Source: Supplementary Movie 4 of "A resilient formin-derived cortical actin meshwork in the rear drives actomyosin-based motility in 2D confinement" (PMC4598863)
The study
The authors ask which actin assembly factors build the cortical actin of migrating Dictyostelium amoebae, and test what the formin ForA does in cell shape, cortex mechanics and motility, with and without confinement.

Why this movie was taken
It is part of the basic description of where active ForA is found in living cells. Growth-phase forA-null cells were reconstituted with GFP-ForAΔDAD, a ForA lacking its C-terminal autoinhibitory domain and therefore constitutively active. They move freely on a glass-bottom dish in phosphate buffer, without an agar overlay, and were filmed by confocal microscopy (488 nm excitation). Left: transmitted light (apparently the pseudo-phase contrast named for a related movie). Right: GFP-ForAΔDAD in green, same field. The sequence was chosen to follow a cell that changes its direction of movement. The printed clock is min:s, from 00:00 to 16:44; 147 frames, so about 7 s apart if evenly spaced. Scale bar 10 µm.

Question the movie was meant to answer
Where is active ForA in a moving cell, and does its distribution change when the cell changes direction?

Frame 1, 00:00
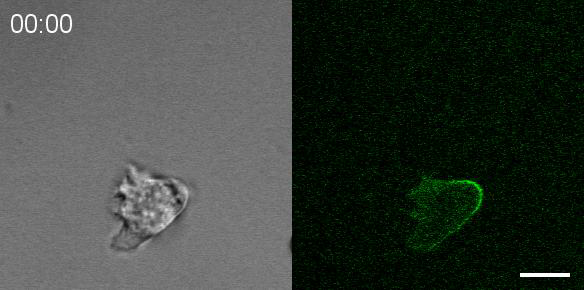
This Dictyostelium amoeba crawls by coupling two actin networks. At the front, Arp2/3-branched actin pushes out pseudopods; around the sides and rear, a thin contractile cortex of actin and myosin II holds the membrane against internal pressure and helps pull the tail in. Formins such as ForA nucleate and elongate unbranched filaments, which could supply that cortex. ForA is normally held inactive by its DAD tail binding the N-terminal half of the protein. GFP-ForAΔDAD lacks this lock, so its signal shows where open ForA settles, not where endogenous ForA becomes activated, and it does not measure actin itself. A turning cell will test whether that site is fixed or follows polarity.

The cell is already strongly polarised. GFP-ForAΔDAD forms a thin continuous arc at the membrane of the smooth, rounded end, thins along both flanks, and is weak and diffuse in the cytoplasm. The opposite side is ragged with small projections and bears a clear, granule-poor lobe, as expected of an actin-filled pseudopod; neither has a comparable rim. So the rounded end is probably the rear and the irregular side the front, but a single frame cannot give direction; displacement must confirm it.

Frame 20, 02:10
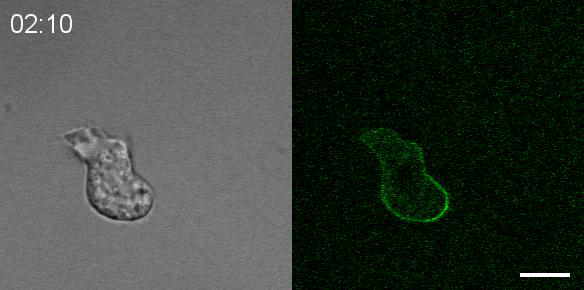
The cell turns by replacing its leading pseudopod, and active ForA's territory shifts with the new polarity. The body has moved several micrometres away from the rimmed, rounded end, which confirms that this end is the rear.

The lobe present at the start retracted within about 20 s, and its rounded remnant carried a GFP-ForAΔDAD rim. A broad new front then spread opposite the tail until a bud arose at about 01:08 on one flank, at the edge of the ForA rim. Its base kept a bright ForA line while the growing bud held only diffuse signal. By 01:50 that bud was a large pseudopod and the old front was shrinking. By 02:10 the rim had extended around that abandoned side, while the new pseudopod has only weak, diffuse signal.

So the rear site is not fixed: membrane that stops protruding can acquire active ForA within tens of seconds. Because this ForA lacks its autoinhibitory lock, the pattern must come from localisation cues beyond DAD release, probably rear lipids such as PI(4,5)P2 or Rho-family GTPases. Recruitment from the cytosol and sliding of existing cortex could both contribute.

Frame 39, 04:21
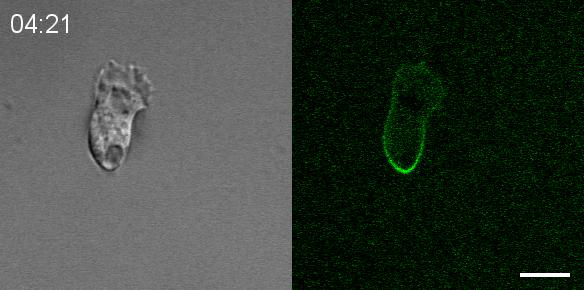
The cell steers at its front while keeping one stable rear. The pseudopod that was leading at 02:10 enlarged until about 02:52, then collapsed to a shoulder by 03:12 as a neighbouring protrusion took over. Its margin had only diffuse GFP-ForAΔDAD at 02:52 but a thin rim by 02:58, so ForA can line membrane within about 7 s of its ceasing to spread; by 03:40 that membrane had merged into a flank. The rim at the tail, meanwhile, drew in from the broad rounded end of 02:10 to a compact cap, brightest by 04:21. A change of pseudopod therefore does not require a new rear: the abandoned membrane gained only flank-level signal, while the tail kept its cap.

Front and rear also advance out of step. From 03:40 to 04:00 the front extended about 3 µm while the tail barely moved; by 04:21 the front had broadened and the tail had come forward about 2 µm. Myosin II contraction and release of adhesion probably drive this catch-up. The brighter cap could reflect more ForA recruitment, or the same cortex compressed into a narrower tail.

From about 04:14 a round vacuole swells just inside the cap, probably a contractile vacuole filling in dilute buffer.

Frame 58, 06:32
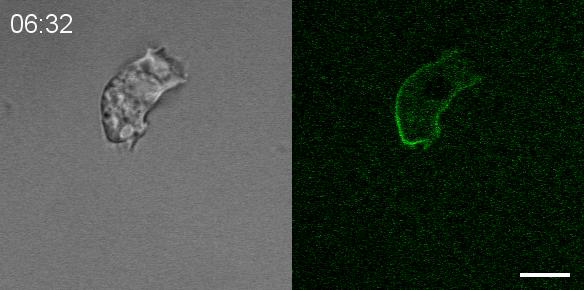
The cell pauses, partly loses its front-rear contrast, then repolarises by protruding to one side of its old axis. The tail catches up by about 2 µm by 04:42 and 4 µm by 05:09, and the broad front collapses. Until 05:50 neither end makes much further progress, and only small projections remain at the front. Meanwhile the tail cap dims and a thin GFP-ForAΔDAD rim surrounds nearly the whole cell, including the former front. Active ForA can therefore occupy front membrane once strong protrusion stops, probably because Ras/PI3K and Arp2/3 activity there no longer excludes it.

From about 05:50 a new pseudopod extends about 5 µm sideways, bending the body. Its leading edge is weakly labelled, while the rim is strongest at the tail and along the outer, convex flank. Small ForA-positive projections also appear on the concave flank beside the tail from about 06:11.

The cap faded by about a third by 05:30 although the tail stayed narrow, so compression alone is unlikely to set its brightness. Redistribution of ForA around the membrane fits better, though a focal shift could contribute.

The tail vacuole, about 4 µm across at 04:28, is gone by 04:48, and a second fills and vanishes between 05:16 and 05:30. The ForA rim stays continuous through both, consistent with contractile vacuole discharge beside intact cortex.

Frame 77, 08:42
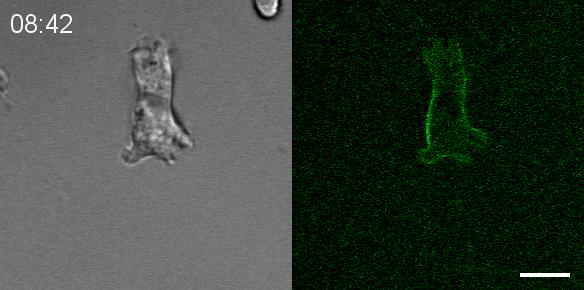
The cell is dismantling its old rear and turning it into a second front. Between 06:39 and 06:52 a gap opens in the GFP-ForAΔDAD cap at the tail as a small lobe emerges there. By 07:34 the blunt tail is only weakly labelled, and the strongest rim lies on the convex flank, stopping near the new lobe.

The two ends then compete. The original front keeps extending until about 07:47, stretching the cell, then narrows and draws back about 4–5 µm by 08:42. The former tail sends out several pseudopods, including a side bud visible by 08:01, before the drifting particle came beside it, and spreads to about 14 µm. A thin ForA rim marks the concave membrane between its projections.

ForA loss thus accompanies the start of protrusion at the tail. Local Ras/PI3K and Arp2/3 activity probably displaces it, although loss of the rear cue could come first. The flank now acts as the most rear-like cortex, and the new direction is still undecided.

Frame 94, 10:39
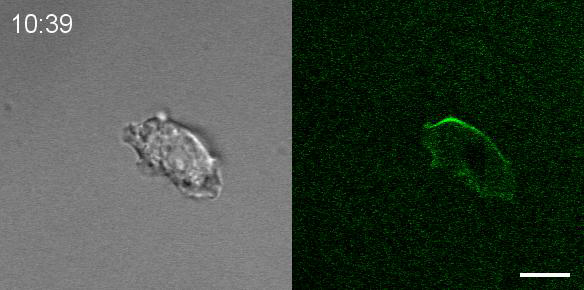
The cell settles the contest by converting its original front into the new rear, so its polarity is almost reversed. Among the former tail's competing pseudopods, one side bud enlarges by 09:03, while the others draw in behind a ForA-rimmed edge. The original front extends slightly once more until 09:03, then narrows, trails thin retraction fibres and withdraws about 16 µm by 10:39.

GFP-ForAΔDAD rims this end from about 09:17, within some 15 s of the start of withdrawal, at first no brighter than the flank. It is about twice as bright as the flank by 10:05 and more than three times by 10:25–10:39. A thin rim thus accompanies withdrawal and the strong cap builds over the next minute: ForA probably consolidates a rear that myosin II is already pulling in, though compression of shrinking cortex could add brightness.

The winning pseudopod carries a thin rim while stalled and rounded at 09:24, then weak signal as it spreads again by 10:19. The once rear-like flank has also lost its strong rim and become ragged. By 10:39 the cap extends along the convex side, facing away from both protrusive regions.

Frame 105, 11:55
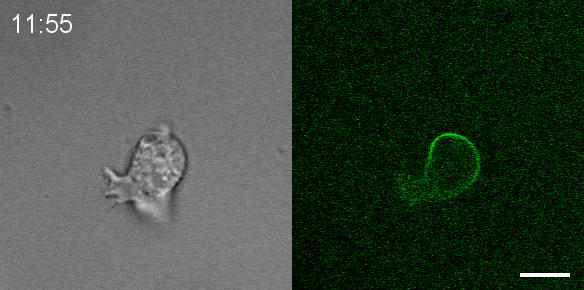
The cell abandons the reversal that seemed settled at 10:39 and turns again, choosing a new front on its ragged flank. The pseudopod opposite the cap stops advancing and rounds up. GFP-ForAΔDAD extends around it by 11:07–11:14, and this end has withdrawn about 7 µm by 11:55. Near the old cap, a small, weakly labelled lobe spreads until about 11:14, then rounds behind a ForA rim by 11:21–11:28.

With both ends drawn in, the elongated cell becomes a compact body, while a granule-poor pseudopod grows from the flank. Its tip emerges from about 11:14 and reaches out several micrometres by 11:28, partly out of focus, so its early ForA cannot be read; by 11:41 it has broadened, with spiky tips. ForA then lines the body strongly opposite this pseudopod and down to its neck, but the pseudopod itself has only diffuse signal, probably cytosolic protein. Rounding suggests cortical tension, probably from myosin II acting on actin that ForA may help build, with Arp2/3-driven growth confined to the uncapped side. A second lobe beside the pseudopod lies out of focus, so its ForA cannot be judged.

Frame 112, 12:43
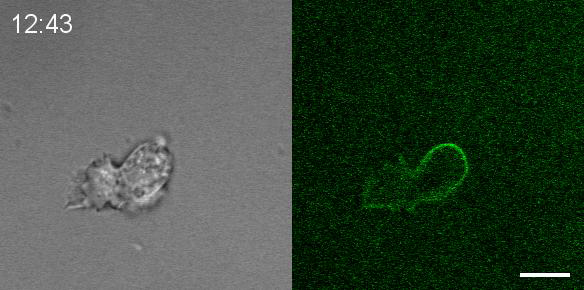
The cell commits to the flank pseudopod as its new front, and the ForA-lined body becomes its rear. The pseudopod tip advances about 7–8 µm in 48 s, while the far side of the body follows by only about 3 µm, so the cell lengthens. The competing out-of-focus lobe shrinks from about 12:23 and is almost gone by 12:43. GFP-ForAΔDAD lines much of the margin it leaves, although its own labelling remained unreadable.

The strongest rim stays on the rounded rear throughout and weakens toward the neck. In the compact pseudopod, diffuse signal is conspicuous until 12:09, then fades as the pseudopod spreads and gains granular texture. This supports cytosolic protein in an organelle-poor space, later thinned or displaced by organelles. Rear contraction probably helps drive cytoplasm through the neck, while Arp2/3-driven growth extends the front.

By 12:43 a faint line marks parts of the front's edge and spikes, so ForA exclusion there is incomplete; ruffled or folded membrane could contribute.

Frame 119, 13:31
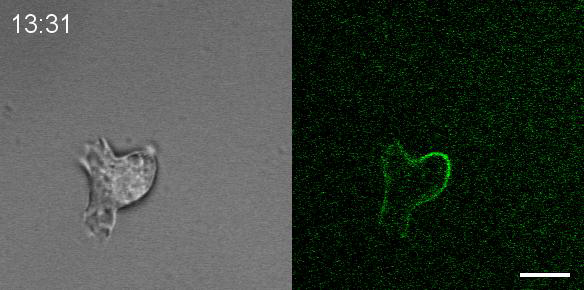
The cell splits its single front into two pseudopods pointing opposite ways, and the membrane between them becomes ForA-lined cortex. The flank pseudopod stalls by 12:57, and its broad edge has only weak or diffuse GFP-ForAΔDAD at 13:04. By 13:11 this edge has begun to withdraw and already carries a thin rim, which persists as it pulls back 2–3 µm in all and becomes concave. So this rim appears within about 7 s, as protrusion gives way to retraction.

The two lobes grow sideways from its corners. The lobe growing more extends about 4 µm after 13:04, its sides rimmed but its tip almost unlabelled by 13:31. The other is smaller, with faint signal around much of its edge, so exclusion there is weaker. Arp2/3-driven growth has probably become confined to these corners, as competing Ras/PI3K patches might do.

The rear keeps its strong cap and advances about 3 µm, so the body shortens. Front splitting thus leaves rear identity intact, but the direction committed to by 12:43 is now undecided.

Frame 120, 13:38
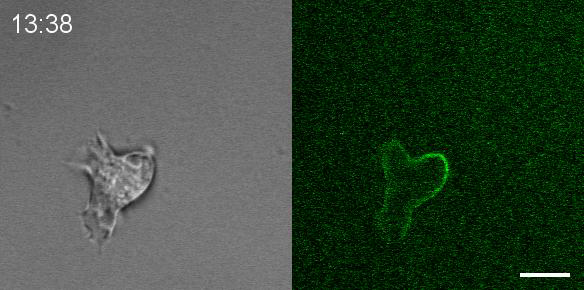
The cell remains undecided: both opposing pseudopods persist and the rear holds its identity. The GFP-ForAΔDAD cap still lines the rounded rear continuously, and that end moves forward by less than 0.5 µm. The concave membrane between the lobes keeps its thin rim, so the loss of protrusion there has lasted beyond the initial stall.

The clearest change is at the lobes, which put out thin spikes. One on the smaller lobe reaches roughly 2 µm farther out, and a shorter one appears at the tip of the other. The longer spike enters space that looked empty 7 s earlier, so it is probably a growing filopodium rather than a retraction fibre, although a focal shift could help reveal it. It has no detectable ForA signal. In other Dictyostelium work, filopodia depend on a different formin, dDia2, with VASP, which would fit separate jobs for the two formins.

Fluorescence background rises across the whole field, so the slightly brighter lobe interiors are not evidence of ForA redistribution.

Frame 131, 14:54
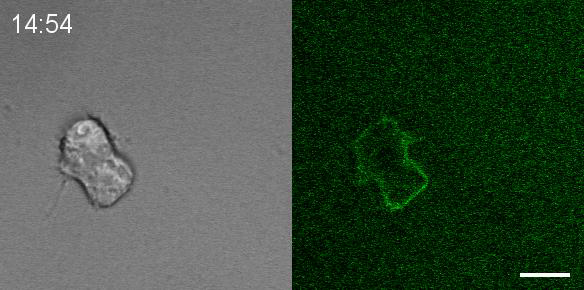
The cell resolves the split in favour of the lobe that was smaller at 13:31, and the losing lobe becomes part of the rear. Both lobes persist until about 14:06, when the larger one narrows; it then withdraws about 9 µm, mostly by 14:40. GFP-ForAΔDAD, almost absent from its tip at 14:06, closes around it as a thin line by 14:13 as withdrawal starts, and more than doubles in strength by 14:40. The rim then joins the old cap into one continuous border. The rear thus gains territory beside its existing cap, and its cortex, probably with myosin II, helps draw the cell into a compact body.

The winning lobe, filled with diffuse signal at 13:52, has advanced about 4 µm by 14:13, then stalls, rounds and gains a thin rim. By 14:54 the old cap has dimmed and front-rear contrast is low, so victory has not brought sustained migration. Small ForA-positive projections roughen the flank beside the lobe, possibly an early new protrusion or just folded membrane.

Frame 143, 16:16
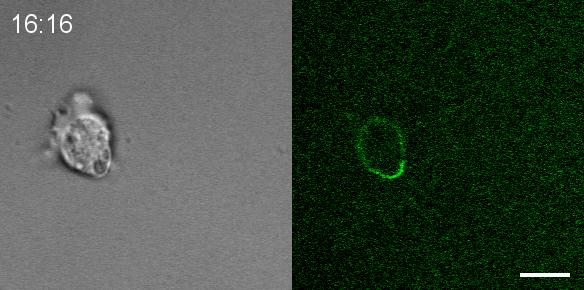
The cell restores a clear front-rear axis: the end that already carried the strongest GFP-ForAΔDAD rim at 14:54 becomes a compact tail and is drawn toward the irregular end. Until 15:28 the cell keeps its waist, and the irregular end bears only spikes and weak rim; at 15:01 one thin spike carries a faint ForA line along part of its length. By 15:35 the waist is gone. The tail advances about 6 µm in all, while the far side of the in-focus body hardly moves, so the body shortens from roughly 18 to 12 µm. Rear contraction, probably by myosin II acting on ForA-supported cortex, fits this rounding.

As the tail narrows its cap brightens, by recruitment, compression or both. Blurred protrusions appear beyond the opposite side, so the thin rim there is probably the body wall in a different optical plane, not a ForA-covered leading edge; exclusion cannot be judged.

A round vacuole becomes visible beside the cap from about 15:42–15:49 and enlarges to about 3 µm, without a ForA ring. It is probably the contractile vacuole refilling in dilute buffer, as it did inside the cap at 04:14–04:42.

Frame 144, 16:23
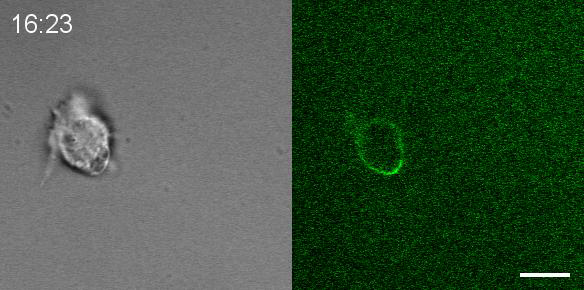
The cell keeps the same front-rear axis, and its tail is still creeping in. The GFP-ForAΔDAD cap stays on the narrow rear and moves about 0.7 µm toward the irregular end, consistent with continued slow rear retraction. The cap looks slightly weaker, but fluorescence background rises across the field, so one interval cannot show that ForA is leaving.

On the irregular flank, a thin, straight process about 6 µm long now points back alongside the body. It has no detectable ForA signal, like the spike at 13:38. It is probably a filopodium, but growing that far in 7 s would be fast, so a process swinging into focus, or a retraction fibre becoming visible, is equally possible.

Beyond the thin rim on the irregular side, a faint patch of diffuse signal now stands above the raised background, without a clear edge. It is probably cytosolic protein in a protrusion coming into the optical plane; most of the blurred protrusions are still out of plane, so the new front's ForA content remains largely unresolved.

The vacuole beside the cap is still present at about 3 µm, so it has not yet discharged.

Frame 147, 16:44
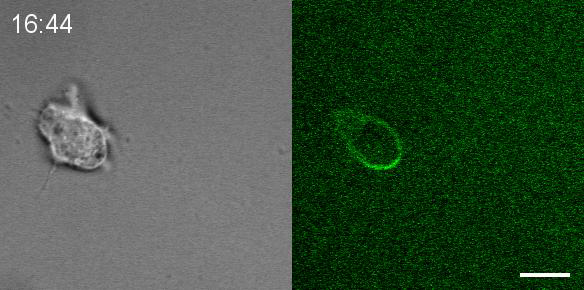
The cell ends the movie by resuming protrusion opposite its ForA-lined rear. The irregular flank produces an in-focus lobe that fills with diffuse GFP-ForAΔDAD by 16:30 and bulges about 2–3 µm outward by 16:44, as organelles enter it. Its margin carries only a faint line, while the strong rim broadens from the narrow tail along the rear edge. This again puts active ForA mainly on the non-protruding cortex, where it probably works with myosin II while Arp2/3 drives the lobe. The rear advances only about 1 µm, so the cell lengthens toward the lobe. Another protrusion narrows to a blurred stalk, leaving its ForA content unclear.

The vacuole beside the cap is distinct at 16:30 but only a small dark spot by 16:37, within about 7 s, consistent with contractile vacuole discharge, though focus could contribute. The ForA rim there persists.

The thin process at 16:23 now looks more like an anchored retraction fibre than a filopodium: its far end stays nearly fixed while its base shifts with the body.

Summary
The amoeba moves by confining protrusion, presumably Arp2/3-driven, to part of its edge while a contractile cortex, probably ForA-supported and myosin II-driven, holds and retracts the rest. Active ForA capped the rear from 00:00, and displacement by 02:10 confirmed which end that was. The cell steered in two ways. It swapped pseudopods while keeping one rear (02:10–04:21), or it rebuilt its polarity. During a pause around 05:50 a thin ForA rim surrounded nearly the whole cell. Between 06:39 and 06:52 the tail's cap opened as it began to protrude, and by 10:39 the original front had become the capped rear. That near-reversal was then abandoned, and a flank pseudopod led by 12:43. This front split by 13:31, and the losing lobe joined the ForA-lined rear by 14:40. Contrast was low at 14:54, but a compact tail had re-formed by 16:16 and the cell was protruding opposite it at 16:44. ForA thus followed the cell's changing polarity, although actin, Arp2/3 and myosin II were not imaged.

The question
Active ForA lines the non-protruding cortex, strongest at the rear and weaker along the flanks, and is weak or diffuse in spreading pseudopods (00:00, 06:32, 12:43, 16:44). Its distribution does change with direction: the cap dispersed from about 06:39–06:52 as the tail began protruding, and a new one built up at the withdrawing former front from 10:05 to 10:39. Margins that stopped spreading gained a rim within about 7 s (02:52–02:58, 13:04–13:11). In the companion movies, full-length ForA is diffuse with no rim, and a second cell with unlocked ForA loses the rim where its rear tries to protrude and regains it when that attempt fails. The movie answers both parts clearly for this cell, but only partly in general. Exclusion from fronts is incomplete (12:43), and some protrusions were out of focus. With an unlocked ForA and no actin or membrane marker, it cannot show where endogenous ForA is activated, or whether ForA causes turning.

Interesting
1. A thin ForA rim appeared within about 7–15 s of the start of withdrawal, both at the old front (09:10–09:17) and at the losing lobe (14:06–14:13), and strengthened while withdrawal continued (to 10:39 and 14:40). ForA may consolidate retraction rather than start it. Confidence is low to moderate, because 7 s sampling cannot order the first steps and compression could brighten the cap. Image ForA with myosin II, PIP3 and a membrane marker at higher speed, compare onset times, and inhibit myosin.

2. When protrusion paused (around 05:50), ForA spread around nearly the whole edge. The cortex may be its default site, with front signals excluding it locally. Confidence is moderate; focus could contribute. Trigger local Ras or PI3K activity by optogenetics, and inhibit Arp2/3, to see whether ForA leaves or returns.

3. A round vacuole repeatedly filled and vanished beside ForA-lined cortex, for example at 01:01–01:50, 04:14–04:48, 05:16–05:30, 09:44–10:05 and 15:42–16:37, never with a ForA ring and with the nearby rim remaining. It is probably the contractile vacuole discharging through or beside ForA cortex. In other Dictyostelium work this organelle sits at the rear of migrating cells and its exocytosis depends on PI(4,5)P2 (PMC9344532), so ForA and vacuole might share a rear cue. Confidence is moderate for discharge, low for the shared cue. Test with a vacuole marker such as dajumin, a PI(4,5)P2 sensor, z-stacks and altered osmolarity.

